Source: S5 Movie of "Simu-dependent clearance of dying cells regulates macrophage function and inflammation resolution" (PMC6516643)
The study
The authors film macrophages (plasmatocytes) in living Drosophila embryos and test how apoptotic cells, and Simu, a receptor that macrophages and glia use to recognise and engulf apoptotic cells, affect macrophage behaviour, including at sterile laser wounds.

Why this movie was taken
It is part of the wounding assay comparing two genotypes. Left: control embryo (w;;crq-GAL4,UAS-GFP). Right: simu mutant embryo (w;simu2;crq-GAL4,UAS-GFP; simu2 is a loss-of-function allele). Both are at stage 15, seen from the ventral side at the midline. The epithelium was wounded with an ablation laser in the centre of each field of view; the wound itself is not labelled. GFP (shown in grey) marks macrophages; it is excluded from phagosomes, which appear as dark vacuoles inside the cells. Spinning disk microscopy, maximum projections of z-stacks; one stack every 2 min, printed clock 0 to 58 min (0 is presumably the first stack after wounding). Scale bars 25 µm.

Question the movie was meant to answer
How do macrophages behave in the hour after an epithelial wound, with and without simu function?

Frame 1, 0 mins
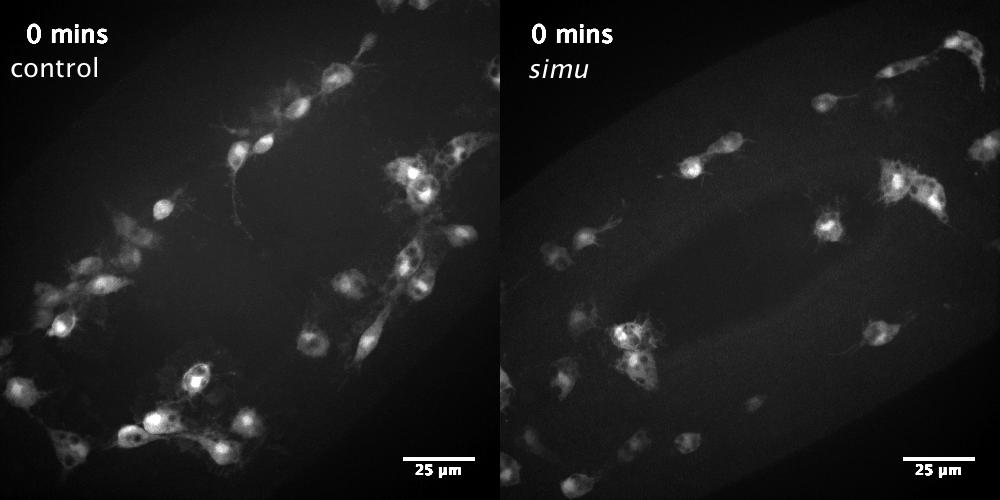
These macrophages (plasmatocytes) are embryonic blood cells that, by stage 15, have spread from the head and patrol the narrow fluid space between the ventral epidermis and the nerve cord. They have two jobs: engulfing apoptotic cells and answering injury. In other work, wounded fly epithelium releases a calcium-triggered burst of hydrogen peroxide, which draws macrophages in within minutes. Simu binds phosphatidylserine exposed on dying cells, so without it, corpses should persist. The experiment asks whether that changes how macrophages reach a wound and how long they stay there.

At this first time point neither embryo shows a wound response. The macrophages still sit mostly in loose rows and clusters flanking the midline, leaving the central wounded area nearly empty. Control cells carry fine filopodia, and one sends a process about 25 µm long into the empty area; this could be early sensing or ordinary patrolling, which a single frame cannot separate. Many macrophages in both embryos hold dark, GFP-excluding phagosomes, so simu mutant cells have evidently still taken up material, probably through other receptors such as Draper. The simu field holds visibly fewer macrophages near the wound, so later differences in recruitment must be judged against that smaller starting pool.

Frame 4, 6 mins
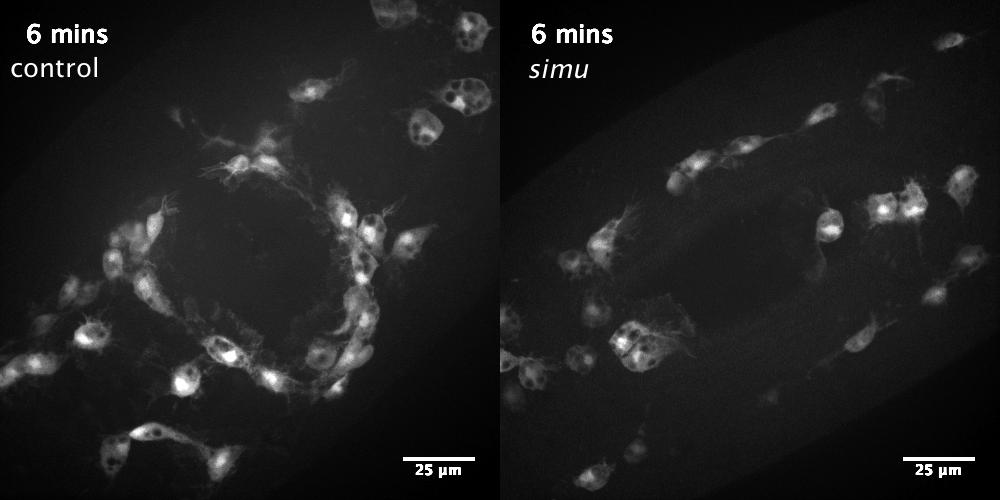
The control macrophages now polarise toward the injury and converge on it. By 4 min the separate flanking groups are bending into an arc, and by 6 min they form a broken ring around a still-empty centre. Cells on its lower side spread thin lamellae inward; one vacuole-filled macrophage travels roughly 15 µm, so carrying phagosomes does not prevent migration. Rac-driven actin assembly probably powers these fronts. Hydrogen peroxide may prime the cells rather than steer them, since other work places it upstream of the damage receptor Draper (PMC4503800); tissue shifting after the wound could also carry some cells passively. The early long process withdraws by 4 min without its cell body following it inward, so it was probably a probe.

In the simu embryo, macrophages do sense something: the vacuolated pair fans a broad lamella toward the wound, and a cell opposite extends a process. Yet their bodies barely advance and no ring forms. The mutant cells may translate protrusion into movement poorly, perhaps through corpse burden or competing corpse signals, but fewer nearby cells also explains part of the difference.

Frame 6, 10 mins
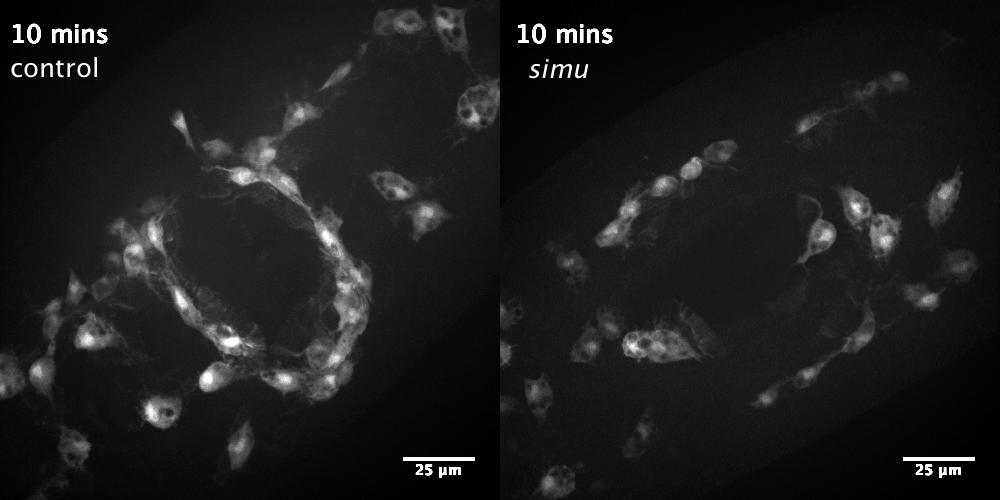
The control macrophages now close their broken ring into an almost continuous cuff. Cells stretch along the presumed wound margin, overlap their neighbours and spread thin lamellae inward, probably to reach debris, while the centre stays clear of cell bodies. Some early arrivals still advance; one on the ring's upper right moves about 9 µm in 4 min. A second tier is arriving: a rounded cell joins from below, and a vacuolated macrophage from outside covers a little over 20 µm. A cell near it moves about 12 µm the opposite way, outward, so tissue shift alone cannot explain these movements and early proximity does not commit a cell to the wound.

The simu macrophages are beginning to translocate too, which weakens my earlier idea that protrusion fails to become movement. Two cells on the far side approach by several micrometres, and the vacuolated pair elongates woundward, though its rear stays put. Others bunch into a chain along one flank rather than moving inward, so recruitment remains sparse and no ring forms. Fewer starting cells and corpse distraction both remain possible explanations.

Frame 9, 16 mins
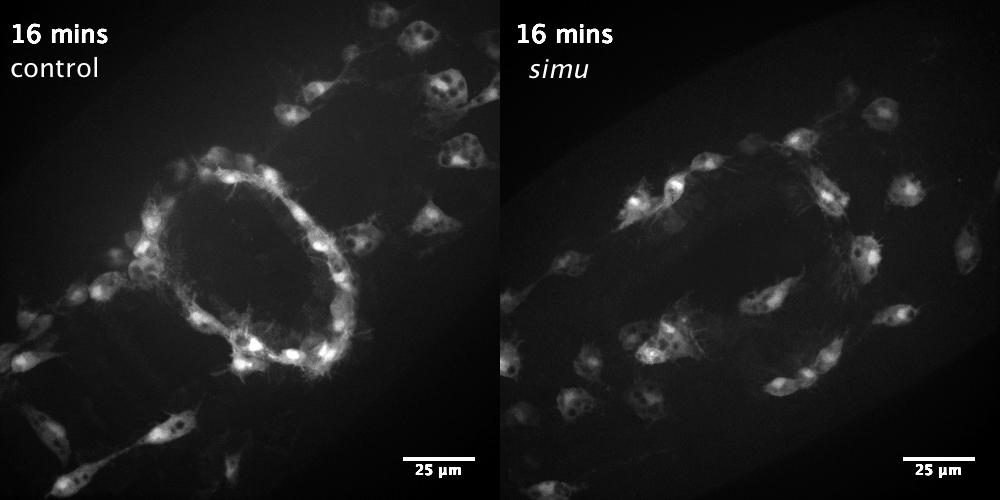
The control macrophages complete their cuff and begin to hold the presumed wound edge, while recruitment goes on more selectively. Cells at the upper left close the remaining gap, and the rounded cell below merges into the ring. Neighbours line up closely, with fringes of lamellae pointing inward, probably handling debris. The opening inside the cuff loses about 15% of its area, from the cuff drawing in, the wound closing, or both. A vacuolated macrophage outside travels about 20 µm to the ring while its neighbour stays put, and another below instead stretches away from the wound. These bystanders may be beyond the signal's reach or occupied by other cues.

One simu macrophage with a curved process migrates roughly 28 µm in 6 min into the central clear area, so lack of Simu does not prevent rapid movement; my early suggestion of poor conversion of protrusion into motility does not hold for this cell. Others fan lamellae inward and form a sparse, broken arc, while the flank chain stays largely behind. The deficit therefore looks more like limited numbers or uneven responsiveness than a general motility defect.

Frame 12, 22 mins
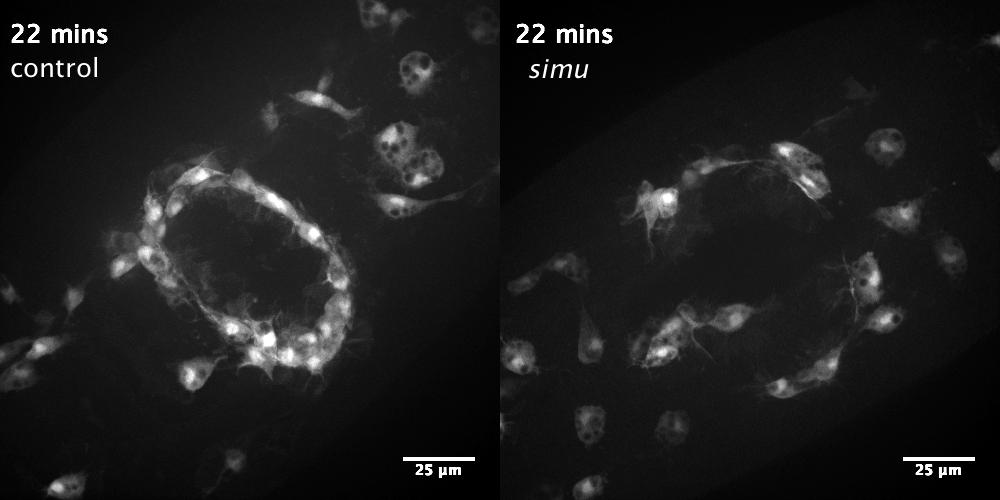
The control ring is established but still recruiting. The vacuolated macrophage outside its right edge flattens into the cuff by 20 min, and cells at the lower right stack several deep as the opening narrows by about a fifth. The cell below that I described as stretching away has since retracted its long process, rounded up and moved almost 20 µm woundward. Heavily vacuolated cells at the upper right also advance, one by about 25 µm. These earlier bystanders were therefore probably late responders, reached by a spreading or relayed signal or released from other tasks.

The simu macrophage that had entered the clear area keeps going in the same direction. By 18 min it has moved about 13 µm further and reached the vacuolated pair on the opposite side, where it stays in contact. It has crossed the clear area without being held there, so either the centre offers little to stop a macrophage or the cell was heading for its neighbours. Others align or pair up along a broken oval, with woundward filopodia. Because the wound is unlabelled, the flank chain I called left behind may already line its margin. Mutant cells apparently can organise around the injury, but there are few of them, and vacuolated cells farther out do not converge.

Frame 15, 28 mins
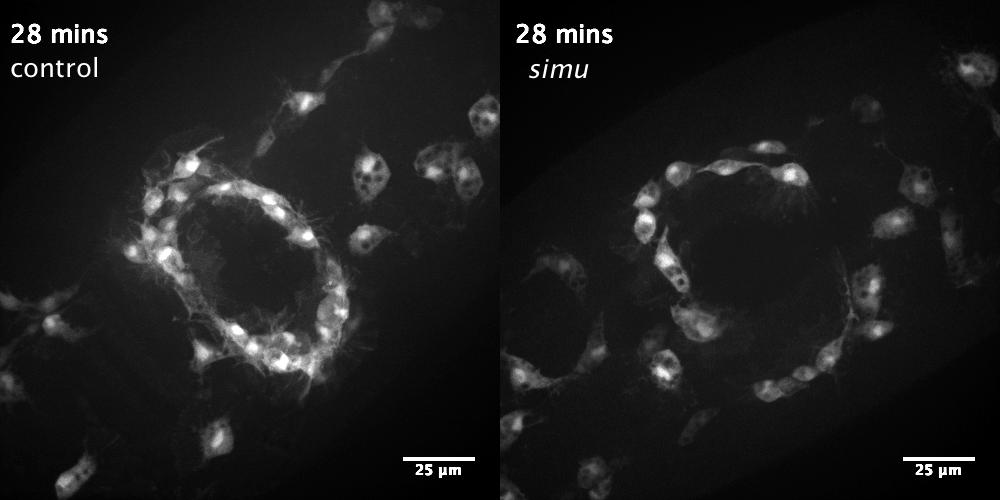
The control macrophages hold their wound cuff while a slow, uneven exchange goes on around it. The late cell below the cuff throws processes onto it and joins by 28 min; at 26 min these processes and the cuff briefly ring a GFP-excluded space about 10 µm across, either an attempted cup or a gap between cells. Two vacuolated cells at the upper right separate from their neighbours and advance about 15 µm; another, farther out, travels sideways and away, so calling that whole group late responders was too broad. At the cuff's upper left, one cell slips outward and points a long process away from the wound. This could be early release or simply crowding at a full margin; filopodia also point outward elsewhere.

The simu macrophages extend their broken oval mainly by spreading along it. A bunched cluster unpacks into single file, and one vacuolated cell moves about 20 µm to link it with the pair below, while the upper pair separates and fans a lamella inward. Margin following and collective organisation therefore do not require Simu. Gaps persist, and nearby vacuolated cells still do not converge, consistent with weak recruitment, although a larger wound perimeter could also thin the line.

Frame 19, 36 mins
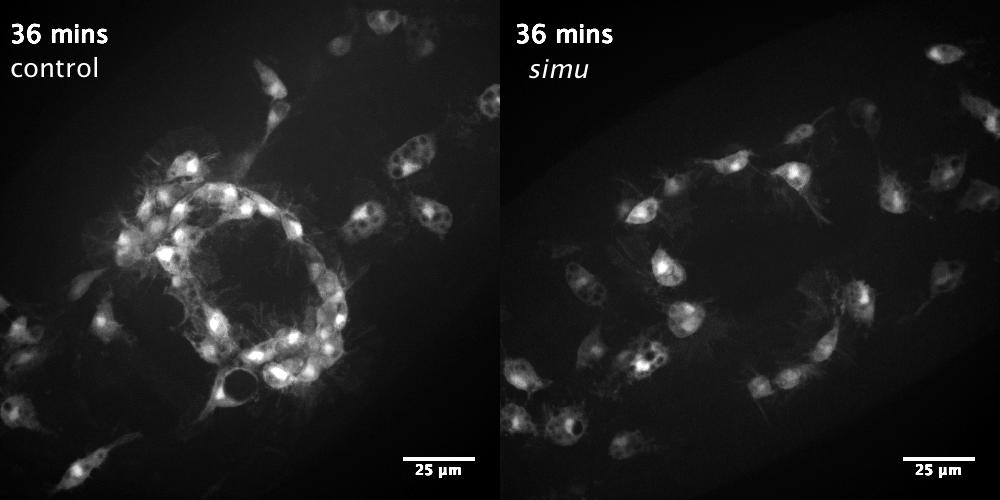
The control macrophages now pile up at the wound and reach for a very large object at the same time. The cuff's left side, one or two cells deep at 22 min, thickens to three or four cells by 34 min, so the wound is still gaining macrophages. Below, a rim about 12 µm across appears beside the cuff at 30 min. The macrophage approaching from below joins it by 32 min, and by 36 min its body has pulled up and the rim is thicker, resembling a phagocytic cup. In other work, macrophages at fly wounds wrap necrotic epidermal cells extruded from the wound edge but rarely internalise them whole (PMC11392819). Such a corpse is a good candidate here, though a fluid-filled space is possible, and a cuff cell may have started the wrap. A fainter, second arc forms at the left margin from about 34 min. A vacuolated cell on the right merges into the cuff by 34 min; the one behind advances about 15 µm, then stalls. The opening shrinks by about a fifth, perhaps following a closing wound.

The simu macrophages loosen their oval instead. The upper file spaces out, elongated cells round up, and a vacuolated cell outside it moves roughly 10 µm away. One far-side cell thins and disappears from view, by leaving or changing depth. This hints at weaker retention, but lamellae still fan inward, so many cells remain engaged.

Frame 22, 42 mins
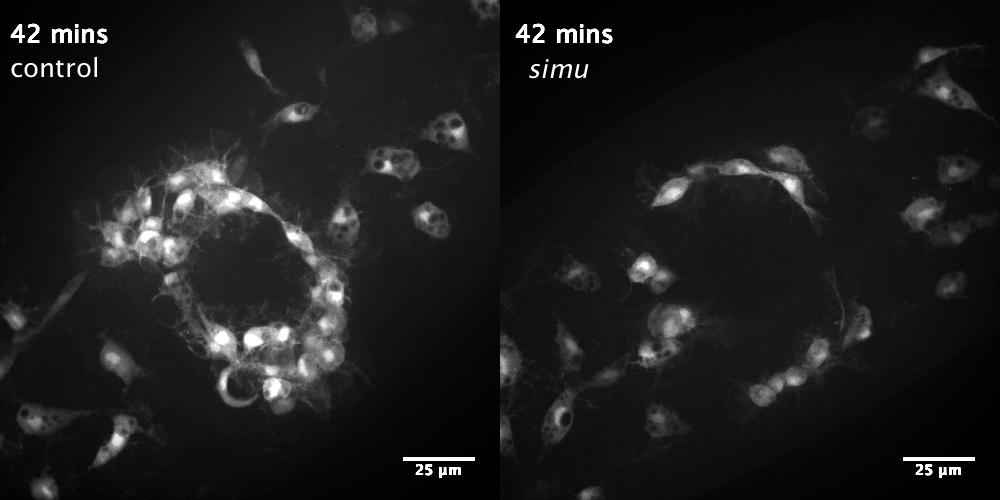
The control macrophages keep the wound cuff but redistribute within it. Cells at its upper left pull into a loose clump, and a narrow break opens below them while the centre stays clear and its area does not change, so closure is not what moves them here. The large wrap looks complete by 38 min, when the engulfing cell's tail has retracted. By 42 min its rim is a crescent, open toward the cuff, with fine processes inside. The cup may have failed to seal, or a neighbour may be competing for the same target, as seen with necrotic cells in other work (PMC11392819), though a tilted rim could look similar. The fainter left-hand arc meanwhile rounds out by 38 min into a thin rim about 12 µm across. Three vacuolated cells on the right still approach, one by about 18 µm, so attraction persists.

The simu macrophages regroup, so the upper file's loosening was not steady dispersal: its cells slide together into a continuous arc, joined by one from outside. Below, neighbours bunch and one sends a long process along the presumed margin. Meanwhile a left-flank cell shifts about 8 µm outward and a far-side cell about 12 µm, leaving wide gaps. Retention therefore looks mixed, not uniformly lost.

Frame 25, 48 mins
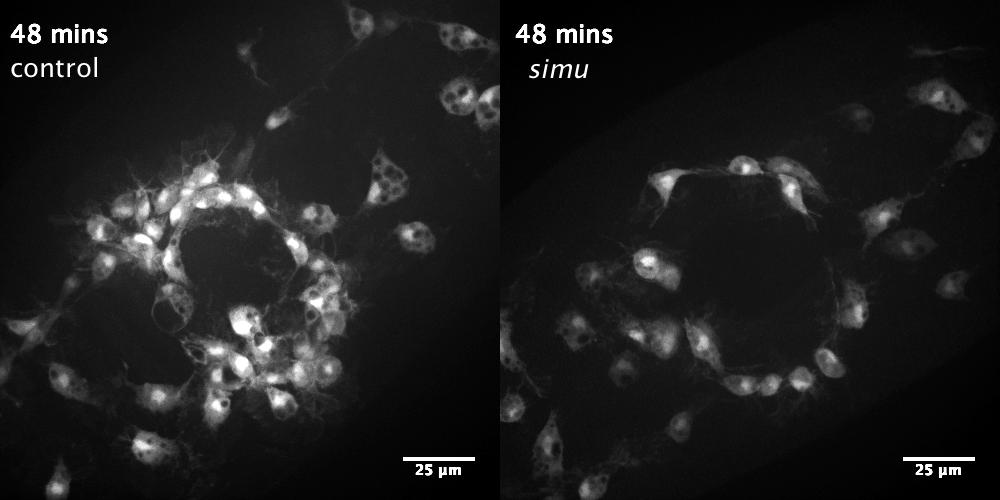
The control macrophages stay engaged with the wound but rearrange unevenly around it. Cells at the lower cuff bulge inward, one by about 8 µm, without the whole opening shrinking to match. On the left, the thin rim persists around its GFP-excluded compartment, now 12–14 µm across; a margin cell rounds up beside it and a neighbour elongates down to it, narrowing the earlier break. The large wrap below instead loses its round rim and by 46 min collapses to a small angular gap while a cell body shifts outward. This favours a failed or abandoned cup, or a target that burst, over completed engulfment, though neighbours could simply be compressing it. Meanwhile a macrophage from the lower left travels about 20 µm and touches the cuff with a process, its body still outside.

In the simu embryo, one cell separates from the left cluster and moves about 12 µm to meet the lower chain, which spreads toward it. Two cells beyond the right margin also advance 11–14 µm. My statement that outer cells fail to converge is therefore too absolute: recruitment may be late and sparse, not absent.

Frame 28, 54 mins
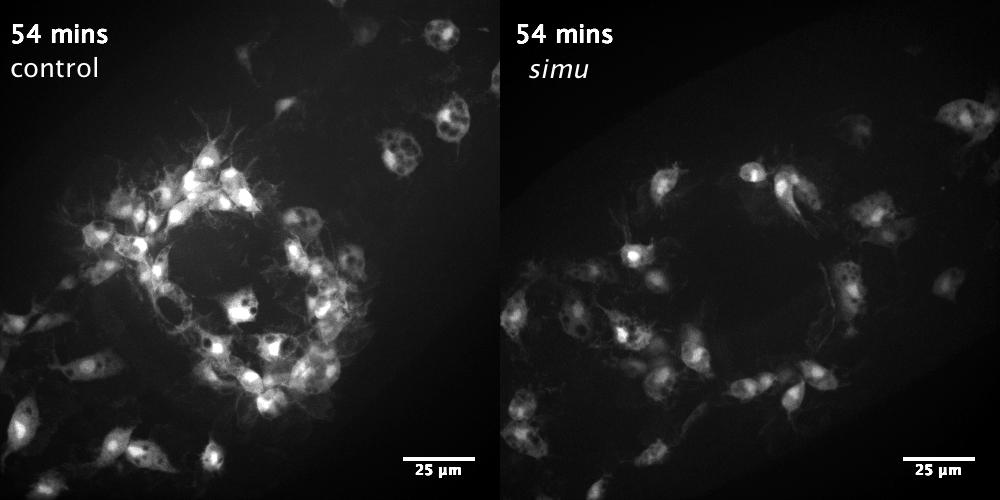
The control wound is now gaining and losing macrophages at once. On the right a vacuolated cell travels about 23 µm to the cuff, while another beyond it rounds up and shifts roughly 10 µm outward. Below, the macrophage whose process had reached the cuff withdraws about 20 µm. A rounded cell beside the collapsed wrap also appears to detach and move nearly 20 µm out, so contact need not lead to retention. The cuff itself comes apart on one side: by 50 min the thin bridge at its upper right parts, leaving a gap of about 10 µm with a vacuolated cell sitting just outside, while margin cells lengthen to close the left break. The GFP-excluded compartment there loses its round rim by 50 min, then becomes an oval hole bordered by several cells. It may be a shared cup or simply an intercellular gap, which weakens my reading of it as one cell's wrap. One bright cell is left isolated inside the opening as neighbours pull back.

The simu macrophages lose contacts rather than abandon the wound: the upper arc's long bridge disappears by 52 min and its cells round up nearly in place, while outer cells on the right edge closer. Thus neither genotype shows clear resolution yet.

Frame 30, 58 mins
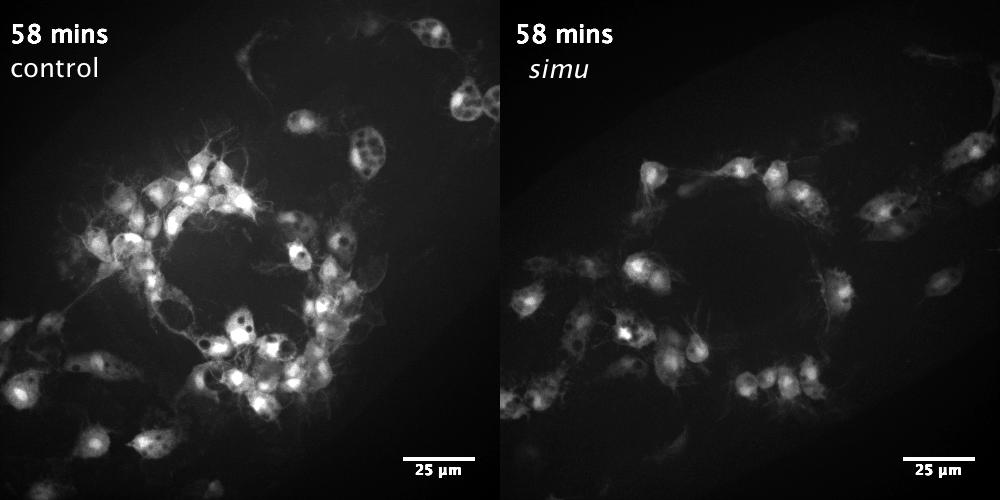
The control macrophages still hold the wound at the end of the hour, while cells outside it keep sorting in both directions. The isolated cell inside the opening moves about 8 µm back into the lower cuff, so its isolation was brief. The upper-right gap stays open, and a cell at its edge moves into the opening. Farther out, a vacuolated cell advances roughly 10 µm and a smaller one moves as far but mostly sideways, while another shifts outward and a cell below withdraws about 11 µm. A left cuff cell forms a process about 25 µm long to an outlying macrophage whose body stays put. The oval hole persists between thin strands, favouring an intercellular gap over a closed phagosome.

The simu macrophages restore the upper bridge by 56 min, so its loss was temporary; the lower cells bunch and round up in place. A right outer cell drifts about 5 µm away, so its approach was not sustained.

Simu is therefore dispensable for migration and margin contact here. The mutant's sparser response could reflect corpse burden, competing cues or fewer available cells, which this single pair cannot separate.

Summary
Drosophila macrophages patrol beneath the epidermis, engulf dying cells and respond to injury; other work shows that wound hydrogen peroxide is needed and acts through Draper, perhaps as a primer rather than a lure (PMC3629559, PMC4503800). At 0 min, macrophages in both embryos sat mostly away from the wound area. In the control they formed a broken ring by 6 min, a nearly continuous cuff by 10 min and a complete one by 16 min, with lamellae fringing the clear centre. More cells arrived through 58 min, including vacuolated latecomers, while some outer cells withdrew. The cuff thickened from nearly single file to several cells deep by 34 min, then loosened into clumps and opened at its upper right from 50 min.

The simu macrophages protruded toward the wound by 6 min but advanced later, and one crossed the clear area between 10 and 18 min. By 28 min they lined a sparse, broken oval. They then spaced out and regrouped repeatedly, but the line never thickened as in the control, and it persisted to 58 min. Neither embryo showed clear resolution.

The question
This movie answers the question partly. With simu function, macrophages converge within minutes, enclose the wound and keep accumulating: most of the early gain in macrophage area around the wound is made by 6 min, and the area rises again by about half between 22 and 58 min. Without it, they still migrate, extend lamellae and line the presumed margin, but under a third of the early gain is made by 6 min and the area levels off after about 20 min. In proportion to its smaller starting pool the mutant's early gain is not smaller, so what differs here is a slower start, fewer cells and no later accumulation. Its clear area is also about twice as large from 28 min. Retention is unresolved: individual mutant cells leave, but others rejoin, and failure to accumulate could mean poor arrival or early loss. One embryo per genotype, an unlabelled wound and Simu loss in every tissue prevent assigning the cause. Another movie of the study helps: a second simu embryo also stays sparse, whereas a simu embryo unable to undergo apoptosis rings its wound by 16 min, which suggests that uncleared corpses, more than Simu's absence from the macrophage, hold the cells back.

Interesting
First, control macrophages answer unequally: some vacuolated cells join by 22 min, one moves 12 µm outward before joining by 34 min, and others remain outside at 58 min. Phagosome load might delay responses, but loaded cells can move fast, so I am unsure. Tracking cells by vacuole volume and distance from the wound, with fewer or more apoptotic cells, would test this.

Second, macrophages in both genotypes line up around a mostly clear centre, yet one simu cell crossed it in under 10 min and settled only on reaching the pair on the other side. The centre is therefore passable but does not hold cells, so margin cells or matrix may provide adhesion or a stop cue; the pattern is clear, the cause is not. Labelling the epithelial edge and matrix, and disrupting macrophage integrins, would separate these.

Third, control cells form thin rims around large GFP-excluded spaces: briefly at 26 min, below the cuff at 30–46 min, and on the left from about 34 min, round by 38 and an oval hole after 50. The one below thickens like a cup, then opens and collapses, as expected if macrophages wrap necrotic wound-edge cells that they seldom internalise whole (PMC11392819); a control in another movie of the study shows a similar rim. The late oval hole looks more like an intercellular gap. Membrane, annexin V, necrosis-dye and phosphoinositide reporters in single z-planes would distinguish them.

